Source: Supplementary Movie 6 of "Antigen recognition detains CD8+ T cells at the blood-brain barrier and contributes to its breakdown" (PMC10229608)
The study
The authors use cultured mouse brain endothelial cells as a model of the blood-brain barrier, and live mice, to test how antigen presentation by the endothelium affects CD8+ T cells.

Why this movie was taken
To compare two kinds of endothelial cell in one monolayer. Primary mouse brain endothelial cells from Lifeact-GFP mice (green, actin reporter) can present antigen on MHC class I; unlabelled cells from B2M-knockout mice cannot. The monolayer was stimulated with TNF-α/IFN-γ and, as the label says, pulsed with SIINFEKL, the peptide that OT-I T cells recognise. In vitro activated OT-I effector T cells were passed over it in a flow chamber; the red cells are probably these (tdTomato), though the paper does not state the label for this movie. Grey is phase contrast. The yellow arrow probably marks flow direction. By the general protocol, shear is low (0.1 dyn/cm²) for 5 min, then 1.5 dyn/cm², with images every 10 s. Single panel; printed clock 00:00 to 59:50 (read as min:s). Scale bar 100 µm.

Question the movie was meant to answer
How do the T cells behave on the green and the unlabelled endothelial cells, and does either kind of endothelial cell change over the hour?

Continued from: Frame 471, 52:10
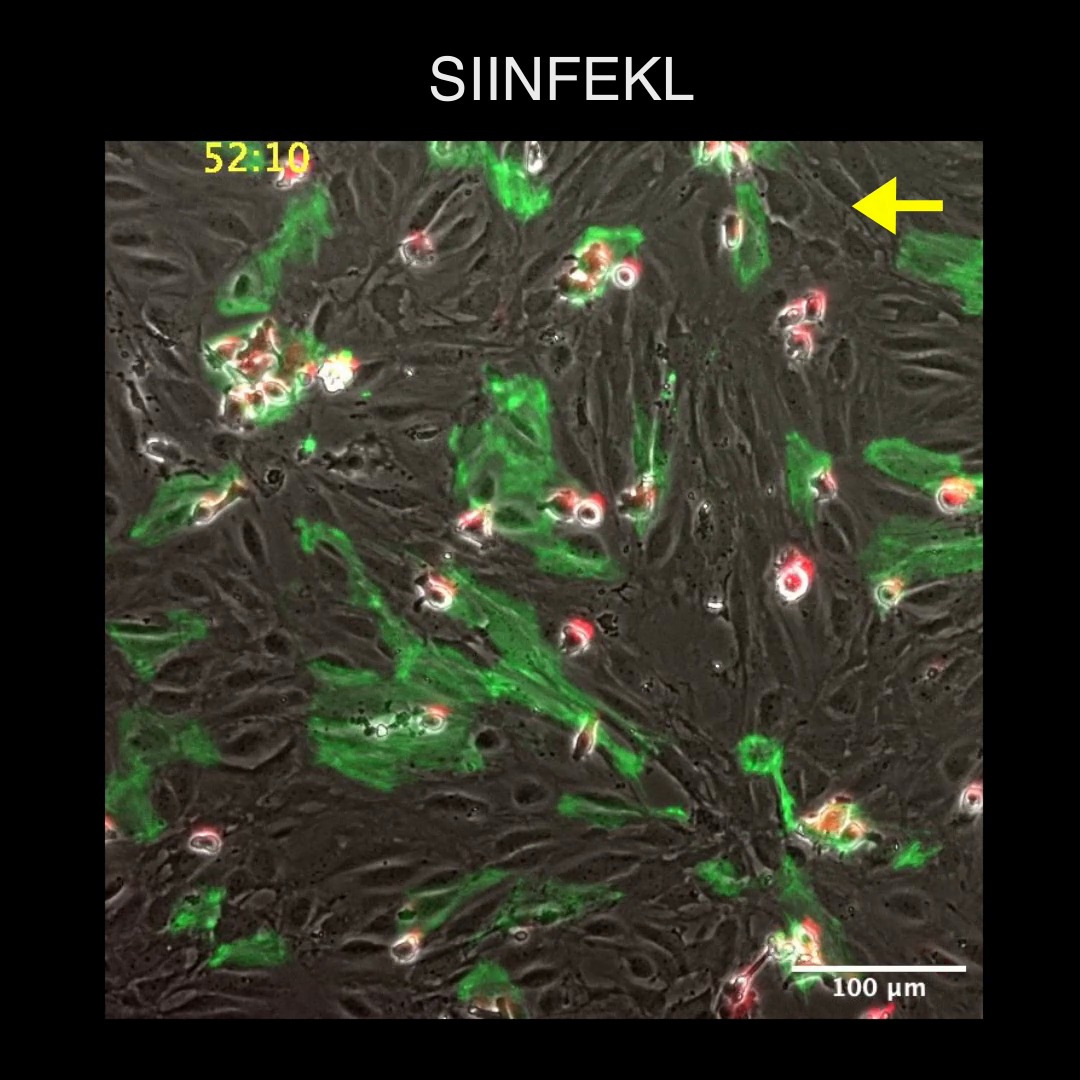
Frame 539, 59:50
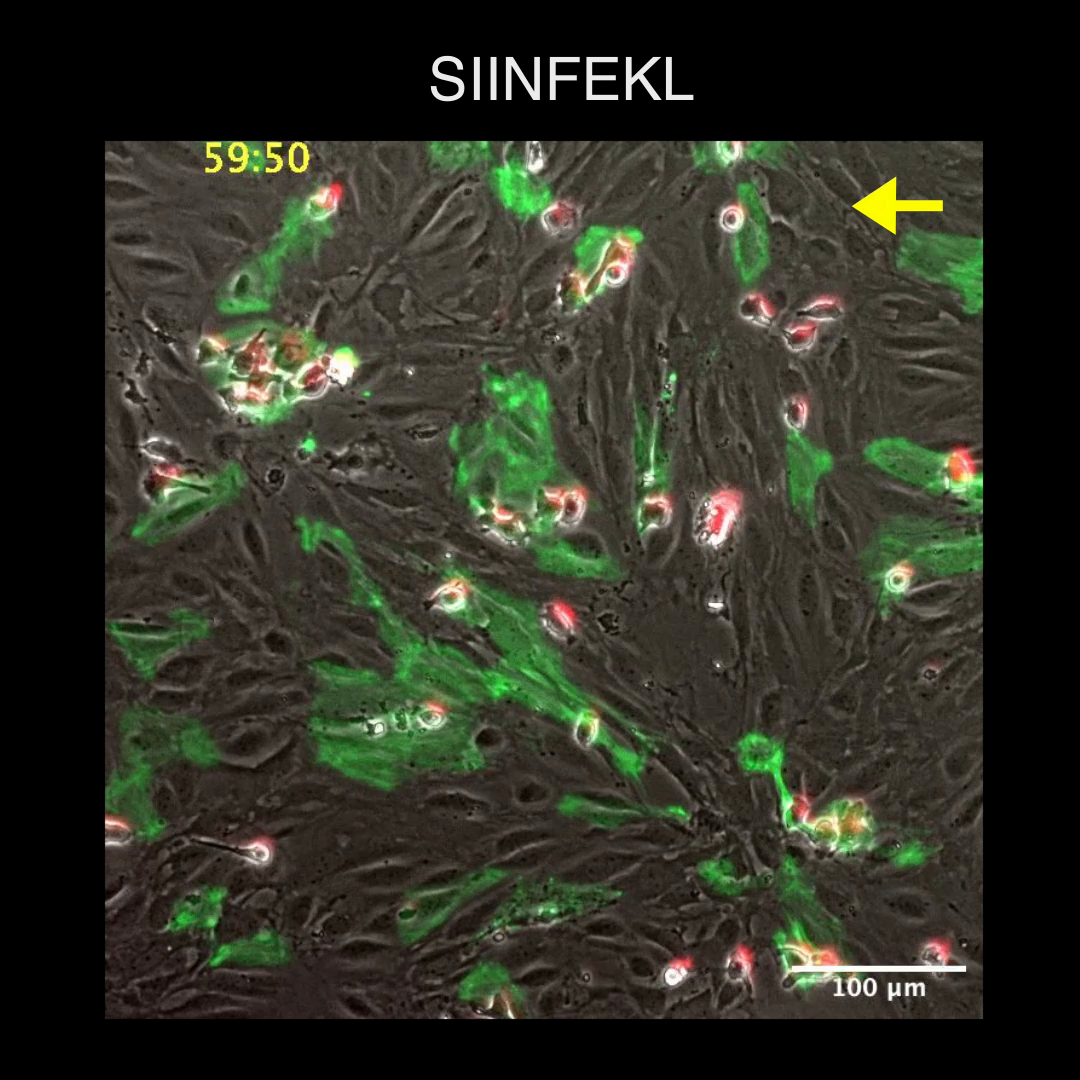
The hour ends with T cells still sampling both endothelial types and one antigen-competent cell breaking up further. One T cell crawls about 80 µm upstream across knockout endothelium to a Lifeact-GFP margin. Another settles at a long GFP cell's tip by about 57:10. Release continues too: two T cells leave GFP cells for knockout endothelium, and both GFP cells stay spread. The triplet over knockout cells starts separating by 58:30, so its mutual adhesion was temporary.

The lower GFP cell that had turned punctate becomes more so, with bright Lifeact clumps along one edge, yet stays attached. In the crowded lower group, a T cell shifts onto the ring cell's stalk by 57:10. This exposes more of the compact GFP cell beside it, whose Lifeact footprint is no smaller than at the start, so it has not contracted.

Most knockout cells remain flat, even under a large T cell travelling about 55 µm. Across the movie, adhesion and crawling need no antigen, and collapse or fragmentation was clearest in a few GFP cells, although one unlabelled cell near the downstream edge also retracted. This supports, without proving, TCR-triggered and probably cytotoxic injury; killing and transmigration remain unproven.

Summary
T cells dock on inflamed endothelium, crawl over it and slow on antigen-competent cells, a few of which then collapse. T cells settle on both endothelial types in the first minutes, and capture persists through a probable shear rise near 05:00. By 03:40 they crawl, sometimes against the flow, presumably using integrins on ICAM-1; CD4+ T cells crawl upstream on ICAM-1 in other work (PMC6527389). From about 07:20 crawlers often stop on Lifeact-GFP cells, though some cross or leave them. Three GFP cells change clearly. The spindle-shaped cell collapses at 17:00–18:30, is a ball by 26:10 and detaches at 39:10. One cell in the large cluster draws in from about 13:30 to 36:10 and loses its strand by 41:10. A lower cell turns punctate at 48:20–52:10, some 20 min after its T cells left. One unlabelled cell near the downstream edge also retracts, from about 21:00 to 36:10. Abrupt losses at 21:40, 28:30 and 39:10 thin the T cells, probably through flow disturbances. Recognition of SIINFEKL probably triggers perforin/granzyme injury and actomyosin contraction, but neither was measured. Death and transmigration are unproven.

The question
Largely answered for T cells, partly for endothelium. GFP cells plus a 5 µm margin cover about 30% of the field and hold 21–31% of T cells in the first 5 min, as expected by chance, but 56% at 13:30 and 64% at 59:50. Detachment takes more cells from knockout endothelium, and motility differs: over 05:30–59:50 about 16% of one-minute steps exceed 5 µm on GFP cells, against 37% over knockout cells (cluster excluded). In mice, blocking Kb–SIINFEKL speeds OT-I cells on brain vessels (PMC5131904), which fits recognition as the brake. Endothelial change is rarer. Compare the spindle cell at 00:00, 21:30 and 36:10 (ball) with 59:50 (lost), and the large cluster at 13:30 and 36:10. Most GFP cells stay spread. The stalked ring cell and the compact cell beside it look altered only because T cells cover them. Knockout changes are harder to see without an actin reporter, and no peptide-free control is shown here. In companion movies, wild-type endothelium retracts under OT-I cells, and in one SIINFEKL field a cell rounds up under wild-type but not granzyme-B-deficient T cells. Those movies support a cytotoxic cause but do not establish it here.

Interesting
1. The lower GFP cell carries T cells until 28:20, is smooth and free of them at 36:10 and 44:40, yet is punctate in Lifeact with phase-bright granules at 52:10 and 59:50. Its neighbour stays smooth, so focus is not the cause. This could be delayed injury continuing after T cells leave. Moderate confidence. Test with caspase and membrane-integrity reporters, with and without perforin-deficient T cells.

2. The unlabelled cell near the downstream edge narrows before T cells are seen on it, then breaks into compact bodies. It may show bystander injury, spontaneous retraction or a wild-type cell with no visible reporter. The retraction is clear, its cause uncertain. Test with a second label on knockout cells and a peptide-free control.

3. The ring cell carried a T cell for about 15 min and the large cell in the cluster carries many, yet neither collapses. In tumour cells, sublethal hits add up or are repaired (PMC8410835), so collapse here may need accumulated hits or sufficient peptide–MHC. The variable outcome is clear, its cause uncertain. Test by titrating SIINFEKL, staining Kb–SIINFEKL and imaging calcium in tracked pairs.

